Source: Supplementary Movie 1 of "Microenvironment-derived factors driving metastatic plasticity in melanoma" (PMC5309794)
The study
The authors transplant a zebrafish melanoma cell line, ZMEL1-GFP (mitfa promoter driving human BRAF V600E, p53−/−, mitfa-GFP reporter), into recipient fish and follow the cells by imaging, to ask about their differentiation state during growth and spread.

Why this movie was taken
It is part of the basic description of the transplant model. An irradiated adult of the transparent casper strain received 300,000–500,000 ZMEL1-GFP cells under the skin (ventral or dorsal; the movie's exact site is not stated) and was imaged repeatedly over about a month. This is a single brightfield panel of the whole fish from the side, head to the left; GFP is not shown here. The cells are unpigmented in culture; melanin, which the authors use as a marker of differentiation, would look dark in brightfield. The printed label gives the day (Day 1 to Day 32, taken as days after transplant). There is no scale bar in the frames supplied. It is not stated whether some frames are interpolated between imaging days.

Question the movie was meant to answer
What do the transplanted cells look like in brightfield over time, and where in the fish can they be seen?

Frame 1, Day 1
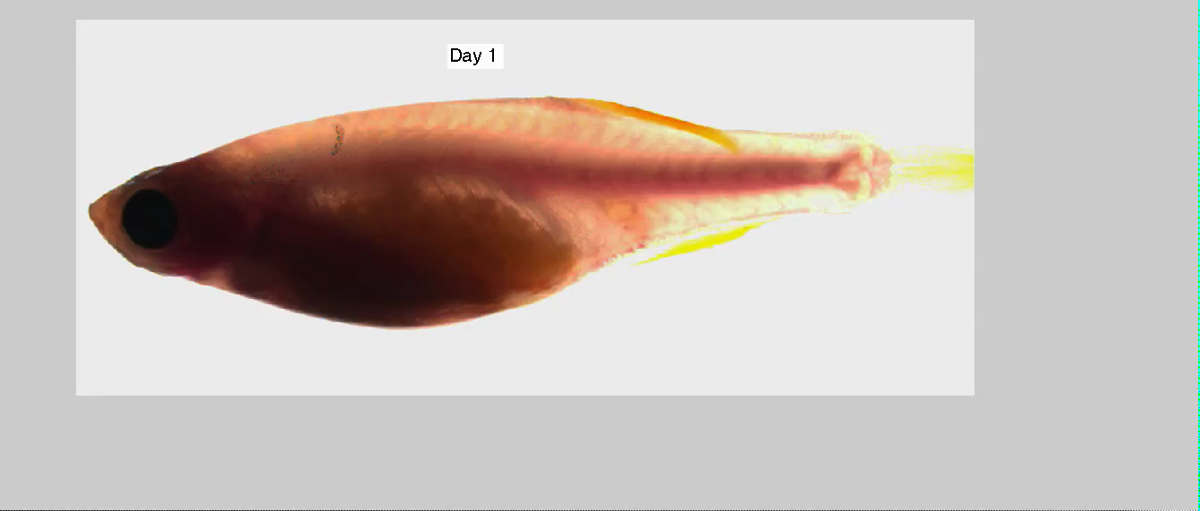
The system is a host fish and a graft of tumour cells. Casper zebrafish lack melanophores and iridophores, so light passes through the flank and shows the muscle segments, the spine and the outline of the viscera. Most of the host's melanin is in the eye, where the retinal pigment epithelium is opaque. Irradiation is meant to suppress the host's immune cells so that the graft is not promptly rejected; other work also irradiates casper fish before giving them ZMEL1 cells (PMC5613480). The ZMEL1 cells carry BRAF V600E, which drives MAPK growth signalling, and lack p53, which would otherwise restrain their division. They belong to the melanocyte lineage and can in principle make melanin, although they are unpigmented in culture. The movie asks whether they grow, spread and darken in the fish.

On Day 1 the graft has no recognisable pigmented mass. The trunk muscle and tail are translucent, as expected if the cells are still few and melanin-free. A faint, pale, ring-like spot in the flank behind the body cavity, between the spine and the anal fin, is the best candidate for the injection wound. The dark belly is probably light absorbed by thick viscera, so early pigment there could be hidden. A dark squiggle of small dots on the back, and a sprinkling of similar faint dots just behind the head, are already present; they are probably residual host pigment, though this frame cannot prove it.

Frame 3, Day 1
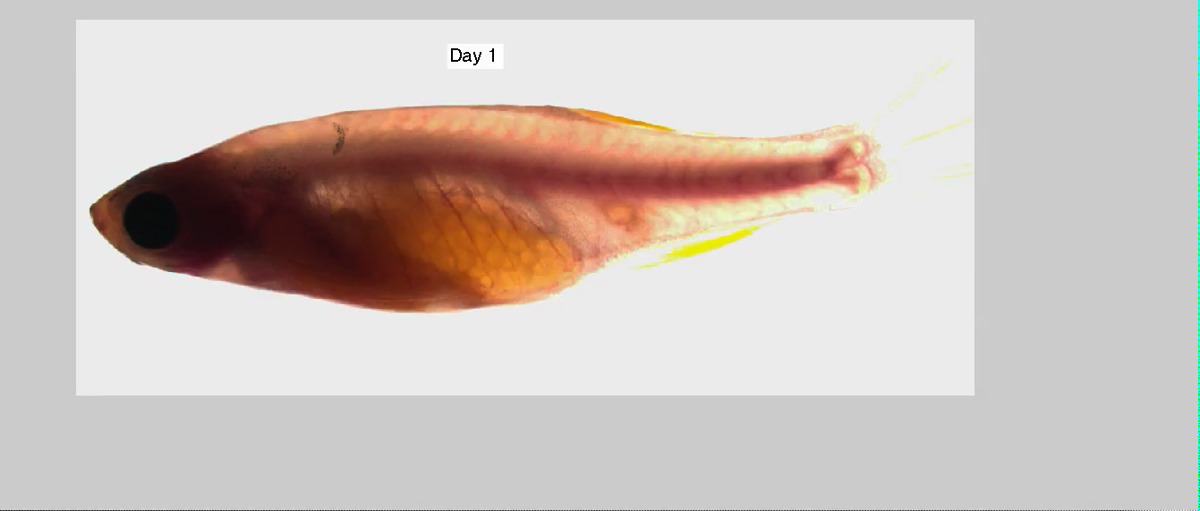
The host's abdomen has become slimmer and passes more light, while the graft still forms no recognisable pigmented mass. The rear belly shows packed, rounded amber profiles, most likely yolk-filled oocytes, which would make this host a female. Thin, dark oblique lines crossing them are probably body-wall vessels or ribs. This supports the earlier reading that most of the belly's darkness came from thick viscera rather than melanin. Gut emptying or release of eggs could have reduced the thickness, though posture and exposure may contribute. The two images are cross-faded, so the slimming is not a continuous movement. They are probably about a day apart although the label still reads Day 1: the study's companion GFP movie, apparently of the same fish, shows the same slim, oocyte-filled belly on Day 2.

The ring-like spot in the flank behind the body cavity is clearer now and still free of pigment, as expected for a healing injection wound. The dotted mark on the back keeps its place relative to the muscle, so it probably belongs to the fish rather than to loose debris. It could be residual host pigment or a mark from handling. Melanin made by the graft seems less likely this early.

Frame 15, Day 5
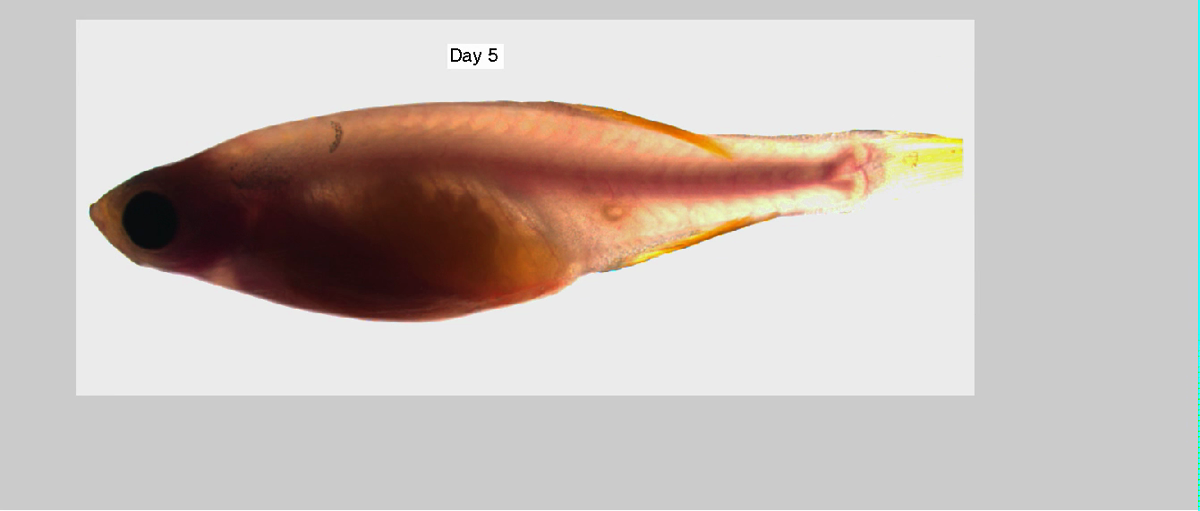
The host's abdomen fills and empties over these days, while the graft still shows no pigmented mass that can be told apart from it. The belly is deep and nearly black by Day 3, slimmer and clearer later under the same day label, then deep and dark again by Day 5. Melanin would not disappear that quickly, so this reversal points to gut contents, ovary and posture rather than to differentiating tumour cells. From Day 3 to Day 5 an opaque mass with a scalloped edge extends backward over the amber region. Lobes of ovary filling with yolk-laden oocytes, which are opaque in zebrafish, could produce this.

The ring-like spot in the flank keeps its place and stays unpigmented, so the likely graft site has not begun to make visible melanin. In the companion GFP movie, apparently of the same fish, a GFP-positive patch occupies this flank and widens several-fold between Days 3 and 5. The ZMEL1 cells are therefore probably multiplying here unseen, because cells without melanin have little contrast in brightfield. The speckled mark on the back keeps its size and place, which favours a stable host feature over a growing colony. Blended outlines recur between successive images, so the fish is sampled only about once a day.

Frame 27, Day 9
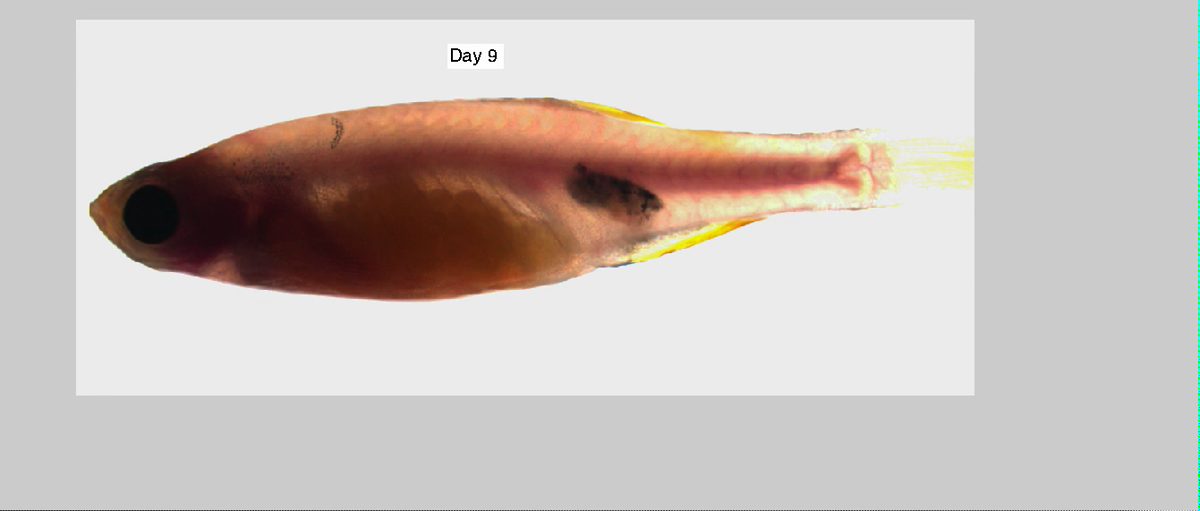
The graft has now declared itself: cells in the flank just behind the body cavity, below the spine and above the anal fin, are making melanin. On Day 5 this site holds only the small ring-like lesion, probably the injection wound. Faint dark specks are already present above and ahead of it in the first Day 7 image and are distinct by late Day 7; more gather toward the rear by Day 8, and by Day 9 they have largely merged into a dense, ragged patch. Casper hosts lack melanophores, so the pigment most likely comes from ZMEL1 cells that have switched on melanin synthesis, probably through MITF and its target tyrosinase.

Pigment deepens mostly within an area already speckled by late Day 7, which suggests that cells already in place are differentiating. The companion GFP movie, apparently of the same fish, supports this: a GFP-positive patch of similar outline had spread about sevenfold in area over this flank between Days 3 and 7, when it was still almost free of melanin. Growth therefore came before darkening, and division probably continues alongside it. That GFP also confirms this flank as the graft site. The dotted mark on the back and the dots behind the head are unchanged.

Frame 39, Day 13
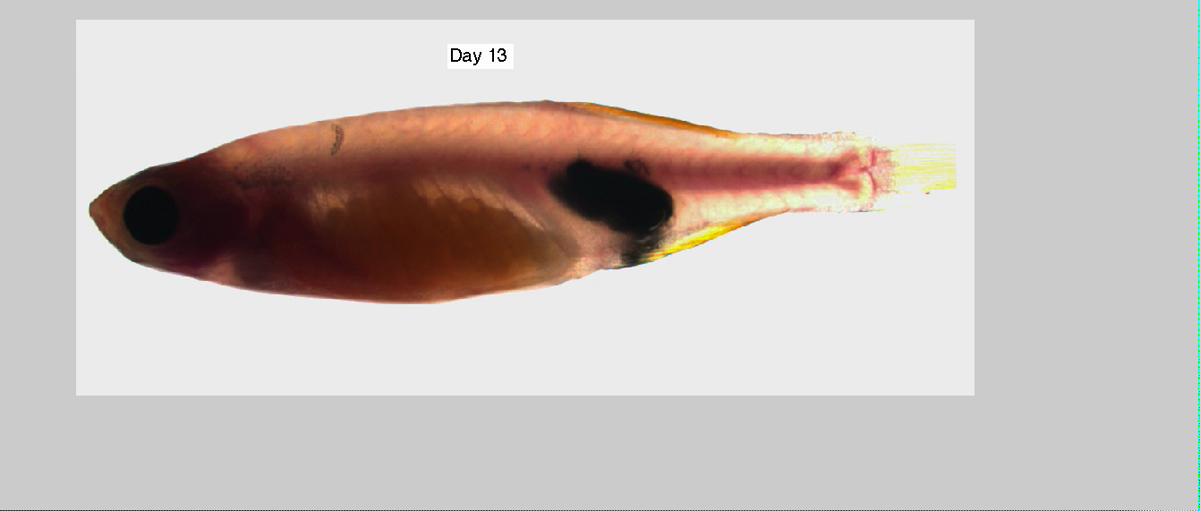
The graft is now growing outward as well as darkening. By the second Day 11 image, melanin-bearing cells have filled the paler gaps in the Day 9 patch, making a nearly uniform opaque mass. Its edge then advances forward, rearward and downward, and by Day 13 it is about a third longer and clearly deeper. Division of BRAF-driven, p53-deficient cells is the likely engine, although unpigmented cells at the rim that switch on melanin would also move the visible edge.

A second pigmented area at the anal fin base, already faintly speckled on Day 9, darkens and joins the main mass. Its streaky texture suggests cells lying between fin muscles or supports, either invading along them or left there at injection. A small, ring-like pigmented spot also appears above the mass near the spine, probably a local satellite.

No distant pigmented colony is evident, but unpigmented spread would be missed. Once opaque, the core cannot report further melanin or thickness.

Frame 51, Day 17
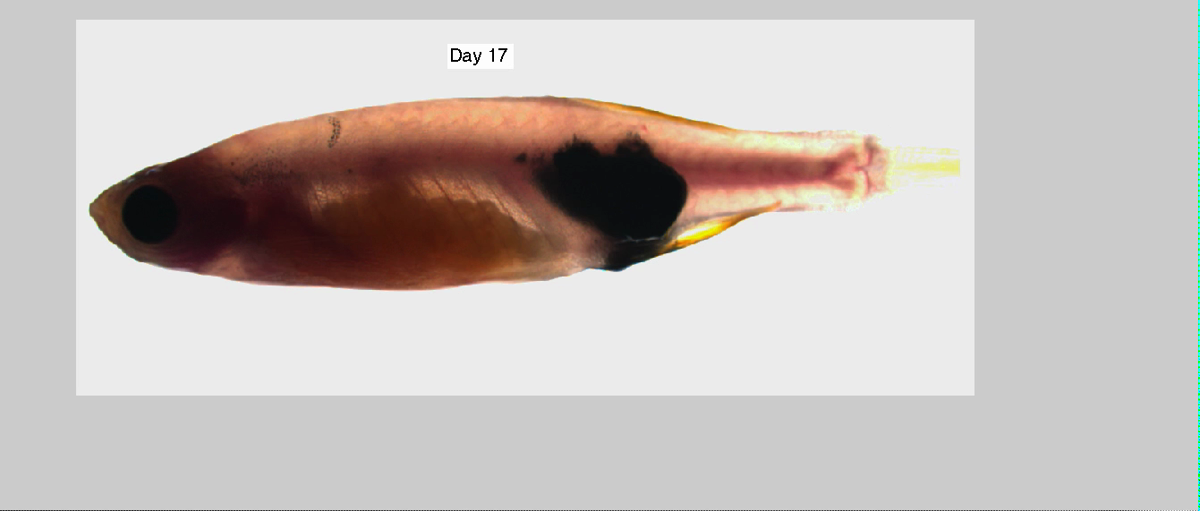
The graft is expanding in every direction visible from the side, and by the end most strikingly toward the back. The pigmented area grows throughout, already by about two fifths by Day 15, and ends nearly twice its Day 13 size. Its upper border crosses the level of the spine as ragged lobes, and the ring-like spot has filled in and become one of them. That fits local spread through or over the muscle, with division and new melanin synthesis both contributing; side-view brightfield cannot give its depth.

A speck ahead of the mass, already faint on Day 13, darkens in place while the main edge draws closer. This suggests a small group of cells seeded earlier and now pigmenting or multiplying, rather than one just arriving.

The anal-fin-base deposit becomes denser and bulges slightly below the body outline. Pale lines still part it from the main mass, possibly connective tissue or fin supports. Above the body cavity near the spine, a single small dark speck becomes visible by Day 17; it is too small to call a distant colony. The dots behind the head have been there since Day 1.

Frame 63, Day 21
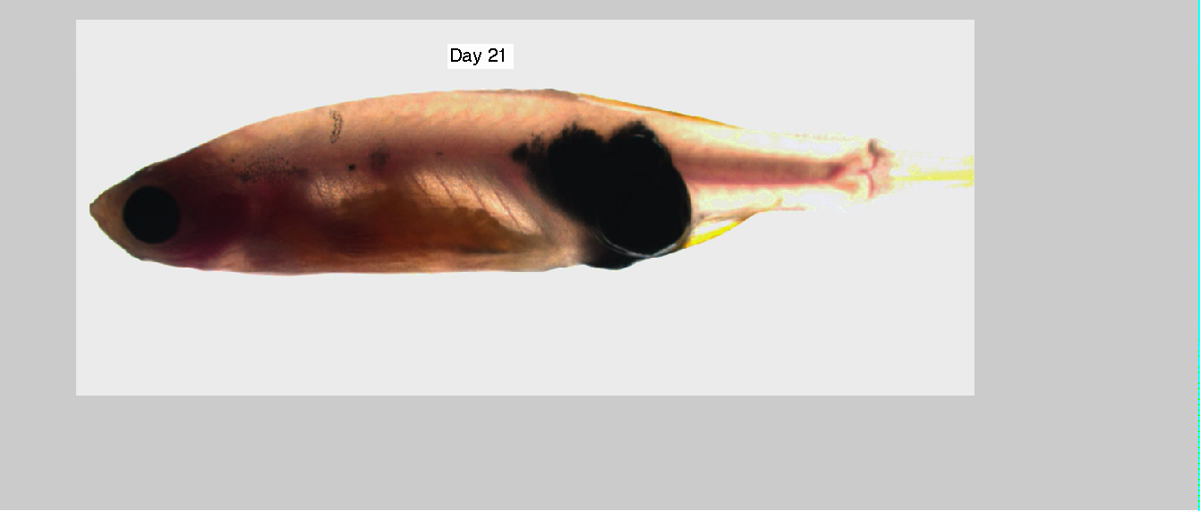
The tumour is now probably thickening outward as well as spreading along the flank. Its side-view area grows only modestly, by about a third, mostly at the rear lobe, which becomes rounder and extends downward over the anal-fin-base deposit. A glinting crease at its lower edge on Day 17 becomes an arc around this lobe by Day 21, as expected if accumulating cells push it out into a dome under stretched skin. The pale lines I attributed to connective tissue or fin supports are therefore more likely light catching this curved surface.

Ahead of the mass, the satellite enlarges and new specks fill the gap, so local colonies are merging with the main tumour. Farther forward, near the spine above the body cavity, the speck first seen on Day 17 darkens and enlarges, a diffuse patch forms just behind it, and a second isolated speck sharpens nearer the tumour. Behind the head, a dark streak forms at the rear end of the old field of dots. These are the first credible distant pigmented colonies. The companion GFP movie, apparently of the same fish, supports the patch and the streak: it shows growing GFP-positive colonies at these two levels of the body, the one above the body cavity since about Day 10, before pigment was recognisable here. Cells probably spread there early, through tissue or vessels, and made melanin later. The separate specks have no such confirmation.

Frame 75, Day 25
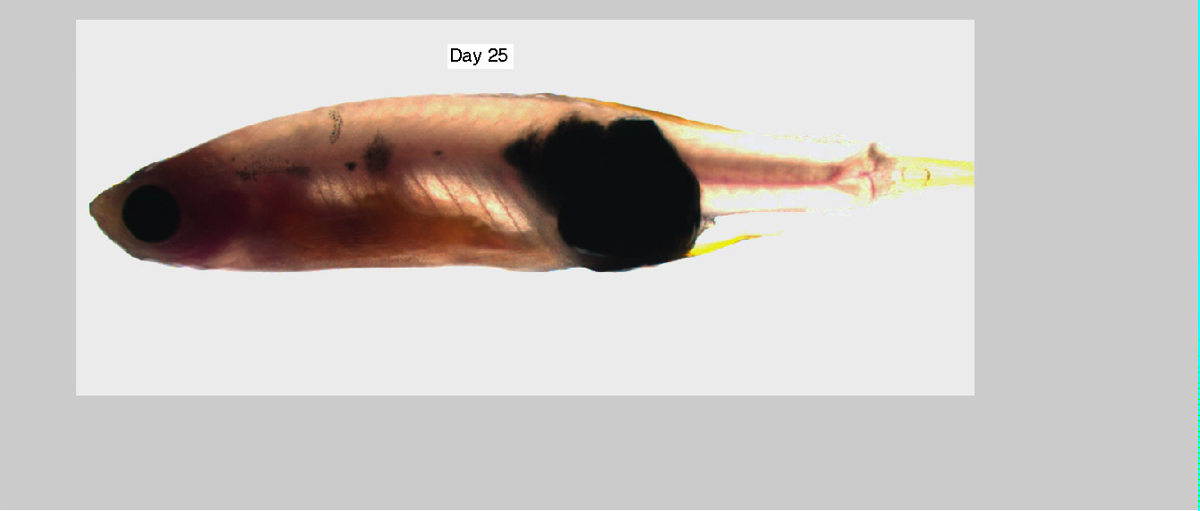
The tumour is still gaining bulk, mainly in its rear, domed part. The lower lobe spreads down and forward over most of the anal-fin-base deposit, and the glinting arc of stretched skin moves with it. By Day 25 this lobe overhangs the paler tissue in front as a smooth, rounded bulge. Smooth edges like this suggest cells piling up and pushing the skin outward, whereas the ragged front border, where the satellite has now largely fused, looks more like infiltration. The forward bulge appears abruptly between Day 24 and Day 25, so a slight roll of the fish may exaggerate it. Pigmented tumour now spans nearly the whole trunk, from just below the dorsal fin to the belly edge.

Near the spine above the body cavity, all the candidate colonies are growing. The diffuse patch enlarges by about a third and becomes much denser, and the isolated specks ahead of and behind it each enlarge by roughly half. The streak behind the head condenses into a distinct dark patch, while the older fine dots in front of it do not spread and the mark on the back shows no steady trend. Growth in these spots but not in the older pigment strengthens the case for distant melanoma colonies, through division, new melanin or both.

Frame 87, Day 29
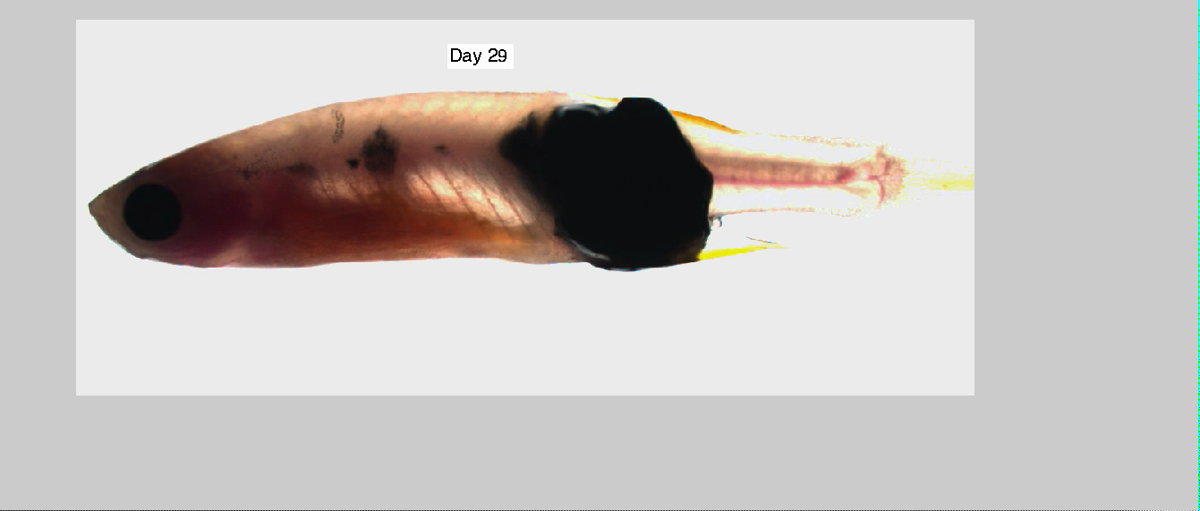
The tumour is now bulging mainly toward the back. On Day 25 its rear upper lobe lies below the body outline; by Day 27 it nearly reaches the dorsal fin base, and by Day 29 it interrupts the outline there. Its side-view area jumps by about an eighth between the two images labelled Day 29. These are probably about a day apart, but a slight roll of the fish may exaggerate the step. Glinting creases also develop around the front upper lobe, as the arc did below, suggesting that accumulating cells are now doming the skin here too. The ragged front tip hardly advances, so bulk growth dominates over visible infiltration. The lower forward bulge persists through Day 29, making roll a less likely explanation for it than I suggested.

Above the body cavity, the diffuse patch becomes denser and about 40% larger in side view. Its edge comes to touch the speck just ahead of it, and the separate speck behind it also enlarges by about half. The patch behind the head remains distinct and grows only slightly. The mark on the back stays stable. This continues to favour several growing melanoma colonies, although division and new melanin cannot be separated here.

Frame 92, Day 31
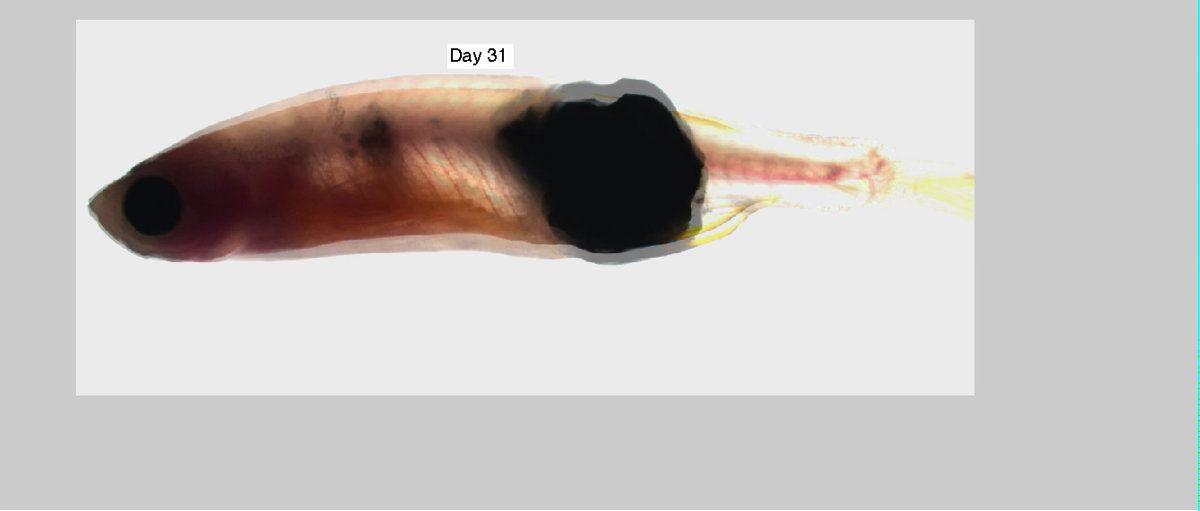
The tumour largely holds its side-view extent over these days. Its upper lobe still interrupts the back outline on Day 30, which makes real outward growth there more likely than the fish roll I suggested as an exaggerating factor. The ragged front tip and rear edge barely advance. The grey rim at Day 31 is a cross-fade between two fish positions, not a fringe of invading or lightly pigmented cells.

The glinting crease along the lower front lobe is gone by Day 30, leaving a smooth dark edge. Pigmented cells may have filled the fold beneath the skin, but a changed angle of light could also hide it.

This plateau does not show that division has stopped, because the opaque mass could still thicken toward or away from the viewer. The suspected colony above the body cavity shows no clear growth by Day 30, and blending blurs it at Day 31, so it neither strengthens nor weakens the case for distant spread.

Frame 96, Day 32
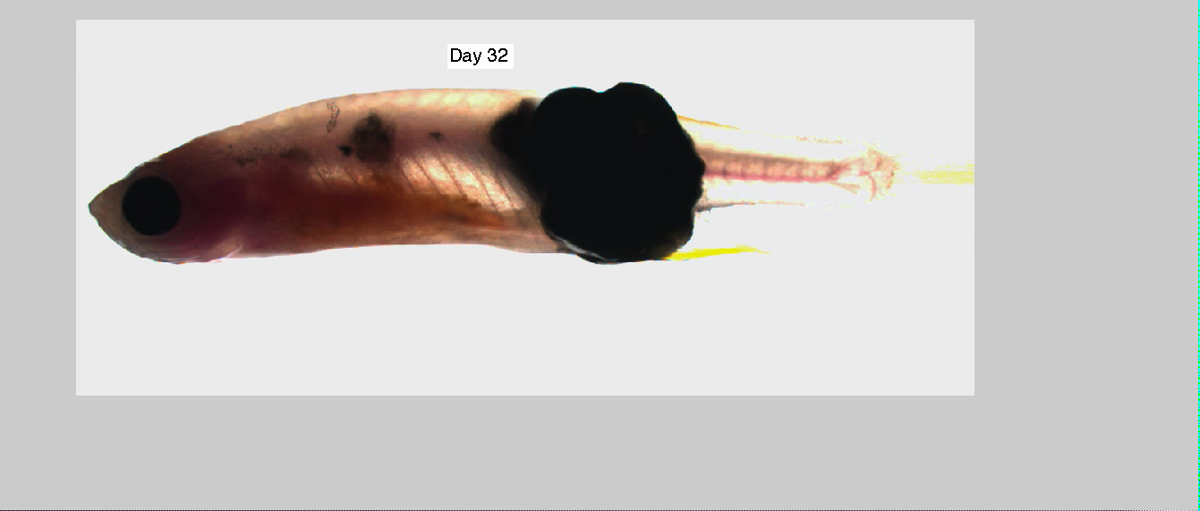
The tumour has nearly filled the depth of the trunk and is still bulging modestly. Its upper front lobe, flattened along the back on Day 31, is a rounded dome above the body outline by the last image, separated from the rear lobe by a notch, and its lower part hangs slightly further below the belly. The ragged front tip hardly advances, so this fits cells accumulating beneath stretched skin more than new invasion, although the fish's posture also changes between these two images. The glinting crease under the lower front lobe is back, so its loss on Day 30 was probably a change in light or angle, not pigmented cells filling the fold.

The colony above the body cavity is still enlarging: its side-view area gains roughly a sixth in this last step, although posture may contribute. The speck ahead of it now adjoins its edge. Farther forward, the dark patch behind the head persists at the rear end of a field of fine dots. Those dots have been present since Day 1, so they are probably host pigment, whereas the patch, which formed around Day 21, behaves like a tumour colony. The companion GFP movie, apparently of the same fish, shows GFP-positive colonies at the same two levels of the body by these days, which makes both more likely to be melanoma.

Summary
ZMEL1 melanoma cells, driven by BRAF V600E and lacking p53, grow in an irradiated host whose transparent skin lets their melanin be seen. The graft forms no recognisable pigmented mass through Day 5, when only a ring-like spot, probably the injection wound, marks its site. The companion GFP movie, apparently of the same fish on the same days, shows the cells already spreading in this flank, so growth precedes darkening. Faint dark specks appear behind the body cavity around the start of Day 7 and merge into a patch by Day 9, most likely because cells in place switch on melanin synthesis. The mass becomes nearly uniformly opaque by Day 11, lengthens by Day 13 and crosses the level of the spine by Day 17, while nearby satellites appear and later merge with it. From about Day 21 its smooth, domed lobes suggest cells accumulating under stretched skin. By Day 32 it covers about four times its Day 13 side-view area, spans nearly the whole trunk and bulges above the back. Separate dark spots emerge near the spine above the body cavity from about Days 17–21. The largest roughly doubles in area between Days 21 and 29 and still grows at Day 32; another patch forms behind the head. These are probably distant colonies. Brightfield alone cannot separate division from new melanin synthesis.

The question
The movie answers this partly. Transplanted cells become visible as dark, melanin-bearing tissue: absent on Day 1, patchy by Day 9, a lobed opaque mass by Day 17, and a bulging tumour by Days 29–32. The main site is clear: the flank behind the body cavity and the anal-fin base. Farther forward, one patch above the body cavity and one behind the head are likely metastases, because both grow and the GFP movie shows GFP-positive colonies at the same body levels. The fine dots behind the head and the mark on the back are present from Day 1 and do not grow, so they are probably host pigment. Brightfield lags behind spread: GFP marks the colony above the body cavity about a week before its pigment is evident. Unpigmented cells, hidden visceral colonies and tumour depth remain unseen here.

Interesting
1. The host's belly falls from about 28% of body length in depth on Day 1 to about 17% by Day 32, mostly after about Day 15, and the GFP movie shows a similar decline. Ovary regression, irradiation damage, reduced feeding or tumour-induced wasting could explain it. I am fairly sure of the net slimming, but not of the cause. Compare irradiated fish without grafts, tracking food intake, body mass and ovary and muscle histology.

2. The likely distant colonies in this movie lie headward of the tumour, along the spine, while the tail stays largely clear. Blood returning toward the heart, or more permissive tissue there, could favour this. Confidence is moderate that they are tumour and low for the route, with one fish. Image GFP-positive cells in fish with labelled vessels, and vary the injection site.

3. The late tumour keeps a ragged front but has smooth domes elsewhere. Infiltration may dominate at the front and expansion under the skin elsewhere. Confidence is moderate for the shapes, low for the mechanism. Section both borders and compare division markers, melanin and muscle invasion.

